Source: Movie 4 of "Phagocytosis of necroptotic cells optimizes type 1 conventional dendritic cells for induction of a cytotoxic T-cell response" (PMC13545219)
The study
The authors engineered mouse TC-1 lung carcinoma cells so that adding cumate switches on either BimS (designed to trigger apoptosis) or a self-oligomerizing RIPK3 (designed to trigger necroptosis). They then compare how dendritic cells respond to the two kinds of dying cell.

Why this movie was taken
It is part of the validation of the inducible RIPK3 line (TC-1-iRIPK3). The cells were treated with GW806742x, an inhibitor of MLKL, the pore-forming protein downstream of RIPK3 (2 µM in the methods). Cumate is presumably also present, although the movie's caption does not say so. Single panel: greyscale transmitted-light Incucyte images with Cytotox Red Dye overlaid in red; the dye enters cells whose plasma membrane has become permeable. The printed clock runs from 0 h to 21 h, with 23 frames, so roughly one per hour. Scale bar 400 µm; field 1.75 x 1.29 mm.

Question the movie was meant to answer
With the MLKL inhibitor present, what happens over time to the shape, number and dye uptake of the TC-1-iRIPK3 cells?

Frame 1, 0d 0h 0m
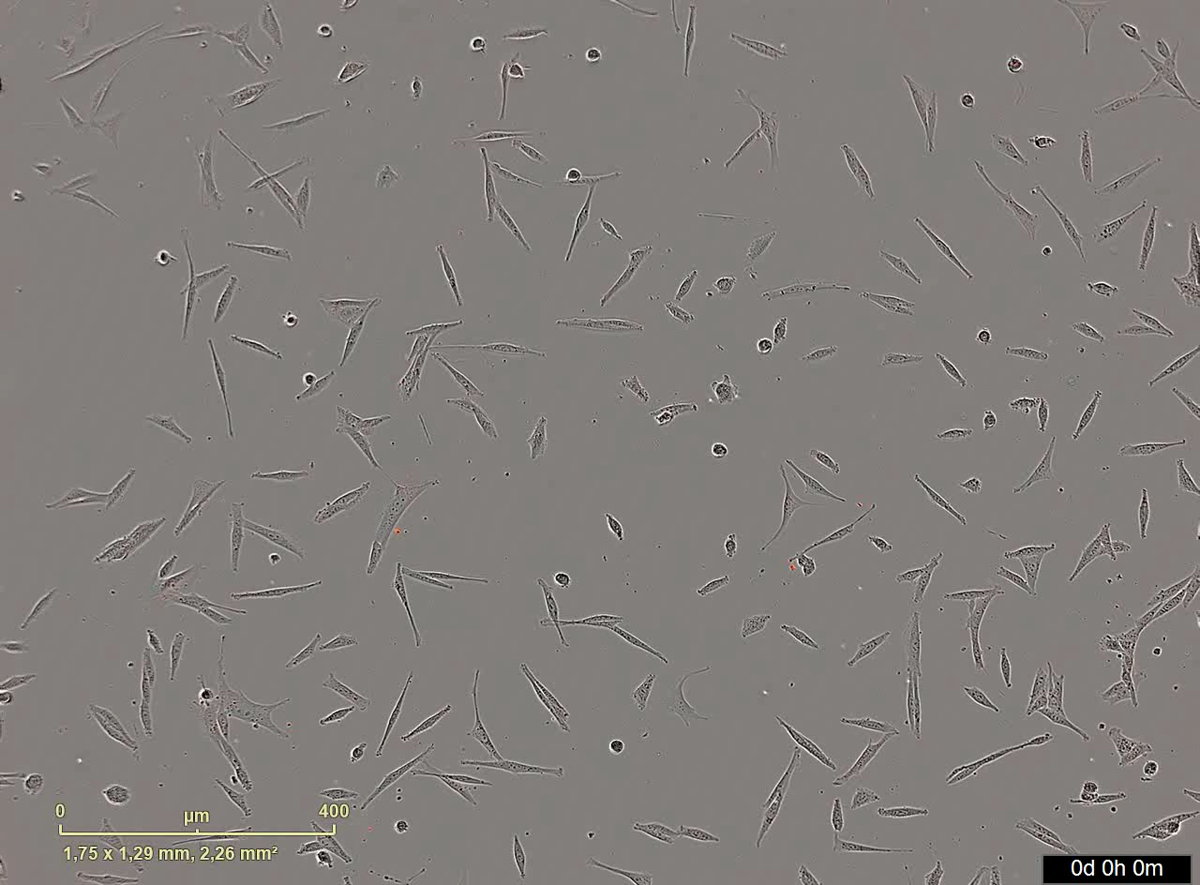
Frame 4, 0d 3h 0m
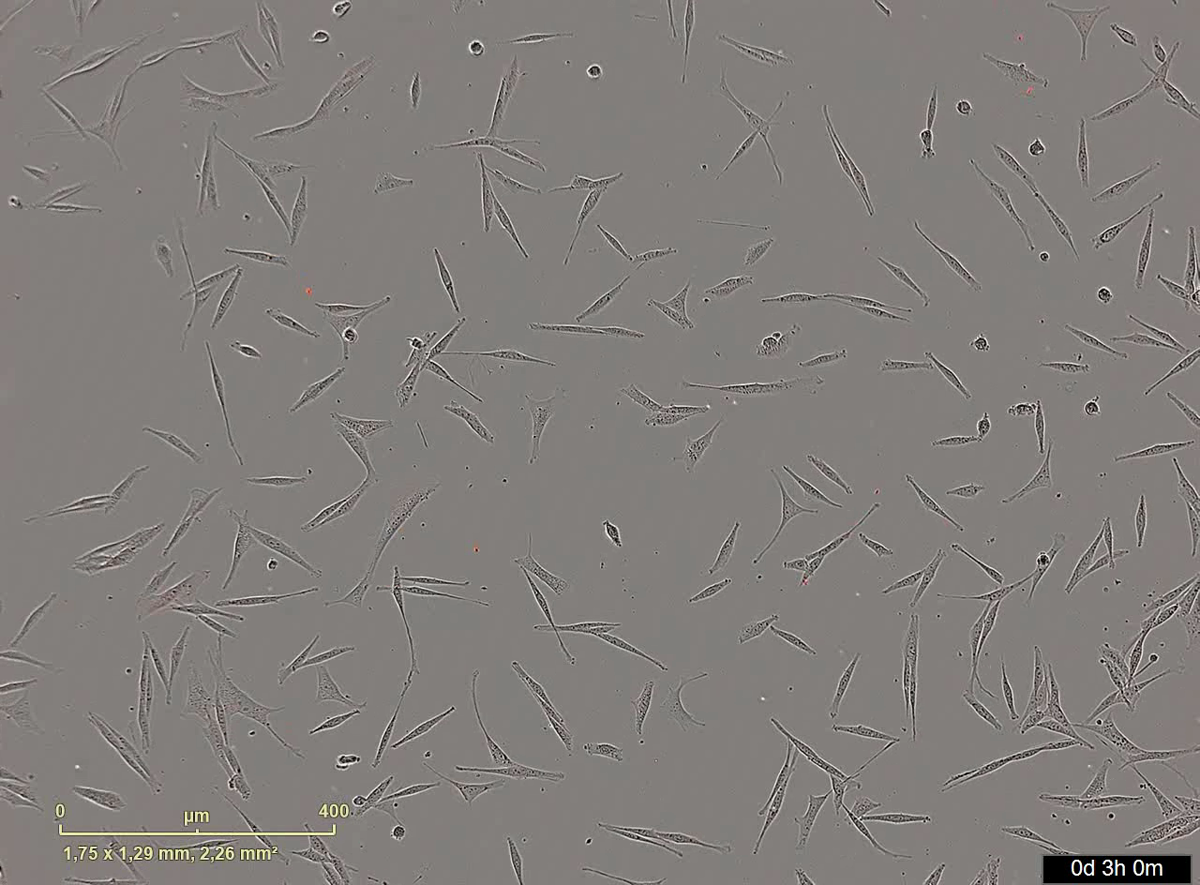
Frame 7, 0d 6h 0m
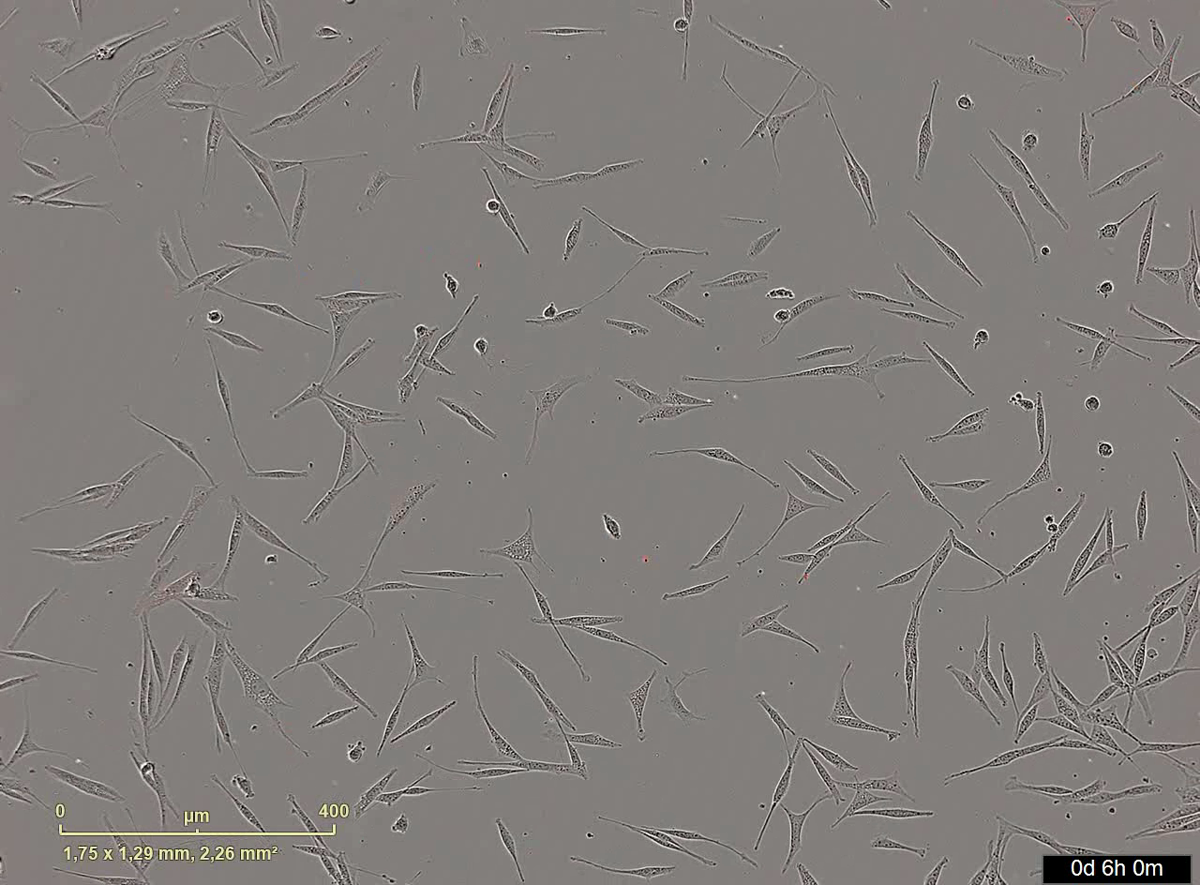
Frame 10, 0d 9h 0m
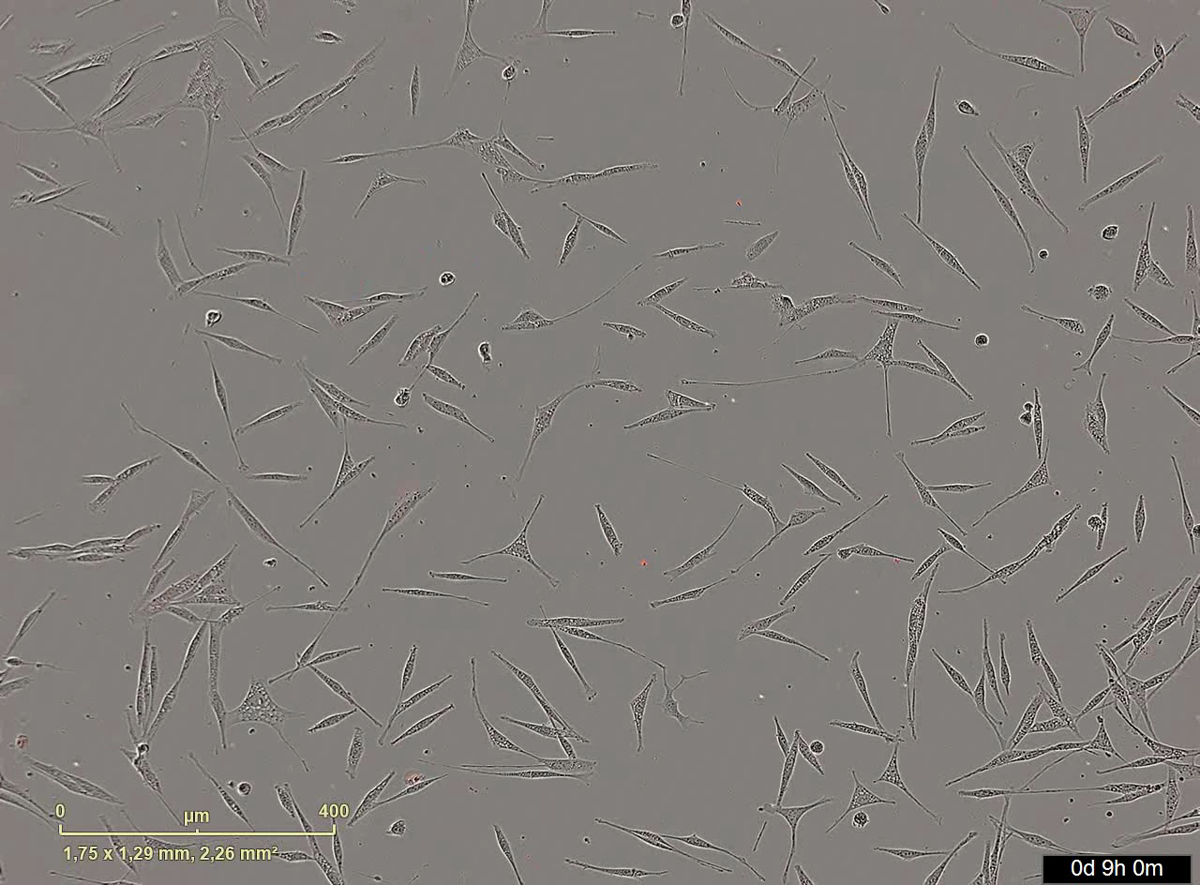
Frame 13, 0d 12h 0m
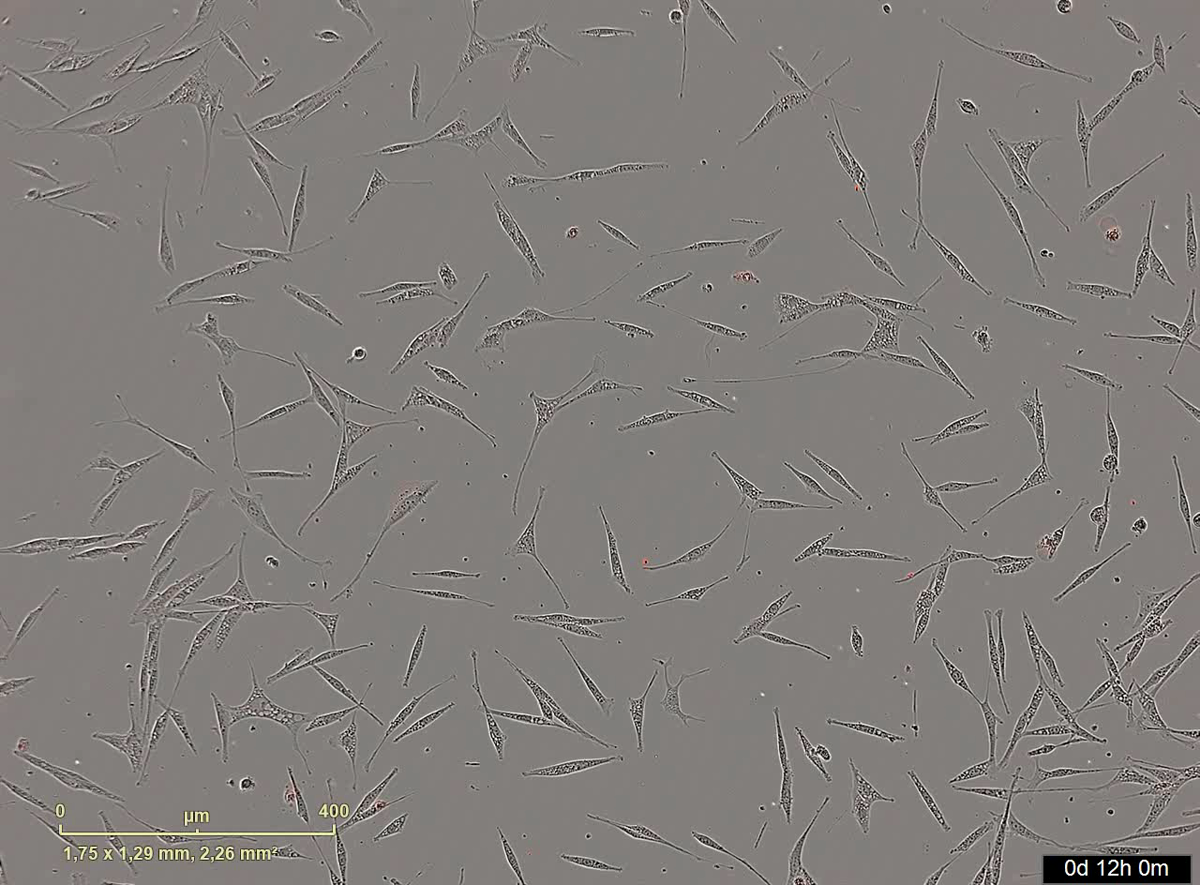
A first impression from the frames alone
Long-rounded cells briefly become two-lobed, then return to a single body instead of giving two daughters. Frames: at least three round, dye-negative cells stay compact for hours and look two-lobed or paired at one time point (about 6 h, 7 h and 9 h), yet a single round body is seen afterwards. The isolated one appears round from 0 h, is two-lobed at 7 h, round again at 8 h, and spreads as one spindle at about 13-14 h. No division into two spread daughters is confirmed anywhere in 21 h. Known: a cleavage furrow can regress, and cells can slip out of a prolonged mitotic arrest without dividing. Inference: some cells called unattached or blebbing may be failed divisions, perhaps caused by off-target kinase inhibition, which would also explain the flat cell number. Dynamic blebbing of poorly attached cells is the main alternative, and hourly frames leave identity slightly uncertain.

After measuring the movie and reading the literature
Cells given a necroptosis blocker stop dividing
In two films with the MLKL inhibitor GW806742x none of 37 sampled rounded tumour cells split in two, against 24 of 71 in three films without it; several drug-treated cells stayed round for hours and flattened again as one cell.

What cannot be tested here comes first: there is no DNA or mitotic marker and no movie of the drug alone, so failed mitosis is an inference.

The first reader saw round cells become two-lobed and then single again. Two of the three cells hold up: an isolated cell, lobed at 7 and 11 h, that spreads as one, and a cell beside a spindle tip, lobed at 5, 6 and 9 h, that flattens as one. The third merges with a neighbour. The lobes are unequal and shifting, closer to blebs than to a furrow.

The better test is what rounded cells do next. I detected rounding events by one rule in all five movies and scored their fates in two shuffled sets without labels. With GW806742x none of 37 events divided (0 of 20 in this movie, 0 of 17 in Movie 5). Without it 24 of 71 divided. The contrast holds within the RIPK3 line (0/20 against 9/27) and within the BimS line (0/17 against 15/44), so it follows the drug rather than the transgene. Only two drug movies and three others exist, one field each, and events within a field are not independent.

One result went against me. The first set had 16 single re-spreads with the drug and none without. The second set found 9 without it, so flattening again as one cell is not specific to the drug. None of those 9 had formed a full sphere, whereas 6 of 7 drug re-spreaders in that set had. In the drug movie spindle-shaped cells become spheres, can hold for hours, and then flatten undivided, which fits slippage or failed cytokinesis. But some were round for only one frame, some untreated cells also stayed round for hours before dividing, and G2 arrest with unrelated rounding remains possible.

The nearest paper used GW806742X as an Aurora A/B inhibitor and found G2/M accumulation in K-562 cells at 1 uM. Another found 56 of 403 kinases inhibited at 1 uM. Tozasertib blocks both cytokinesis and necroptosis. What is left as new is the live view in an adherent line within a necroptosis control.

The source paper reports death signals only; I read its text, Fig. 1 legend, supplement and Fig. S1, but the Fig. 1 image was not available. Scoring was only partly blind.

The block to division is well supported for these movies; its cause is not shown. This is a caution about an unselective inhibitor rather than new biology. H2B imaging and DNA content with the drug alone would decide it.

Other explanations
(a) Poorly attached or retracting interphase cells that bleb and settle. For: 9 no-drug cells do a version of this; many cells are already round at 0 h; lobes are irregular. Against: none of those 9 formed a full sphere, and in the drug movie well-spread spindles become spheres, hold for hours and re-spread. It does not by itself explain 0 of 37 divisions. About 0.15 as the whole story, higher for individual cells.
(b) G2 arrest plus unrelated rounding. Also gives zero divisions and fits the K-562 G2/M result; only a DNA marker separates it. About 0.2.
(c) RIPK3 signalling with MLKL blocked stops division. Against: Movie 5 (BimS line) also has 0 of 17, and induced RIPK3 cells without the drug divide (9 of 27). About 0.05.
(d) Field, density or scoring differences between movies, including bias from partly unblinded scoring. One field per condition, so not fully excluded. About 0.1.
(e) The lobes are regressing furrows. Not shown; they change number, size and position. About 0.3.

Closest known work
Nearest: PMC7718893 (opened). GW806742X described as an AURKA/AURKB inhibitor; 1 uM raised K-562 G2/M from 16.2% to 37.5%, IC50 1.47 uM, with apoptosis. Same drug, similar dose, same cell-cycle stage. Left as new: live views of rounded cells not dividing, in an adherent carcinoma line, inside a necroptosis control.
PMC5104457 (opened): GW806742X hits 56 of 403 kinases at 1 uM, including RIPK1; no division phenotype in the passages read.
PMC5833749 (opened): tozasertib blocks both cytokinesis and necroptosis at similar doses; different drug, via Aurora and RIPK1.
PMC8976052 (opened): toxicity of another necroptosis-blocking kinase inhibitor; no division result in the passages read.
PMC11711630, PMC4685510 (not opened, abstracts only): Aurora B inhibition and polyploidy; Aurora inhibitor profiling.

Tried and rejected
My first claim, that no cell re-spreads undivided without the drug (0 against 16 in the first set), was withdrawn after the second set found 9. Unshuffled strips also show no-drug cells that re-spread as one or stay round for hours before dividing. The compact-run comparison contrasts re-spreaders with dividers, so it is confounded with outcome and movie. Cell counts were rejected: touching cells merge and dying cells inflate the count. Track-length histograms are dominated by dying cells in Movies 1 and 3. Lobe segmentation works only for isolated cells. The third cell was dropped as support. Literature searches for this drug with cytokinesis failure, polyploidy or slippage gave only the K-562 paper. The second set reused drug events already seen in a check, so blinding was weak for those.

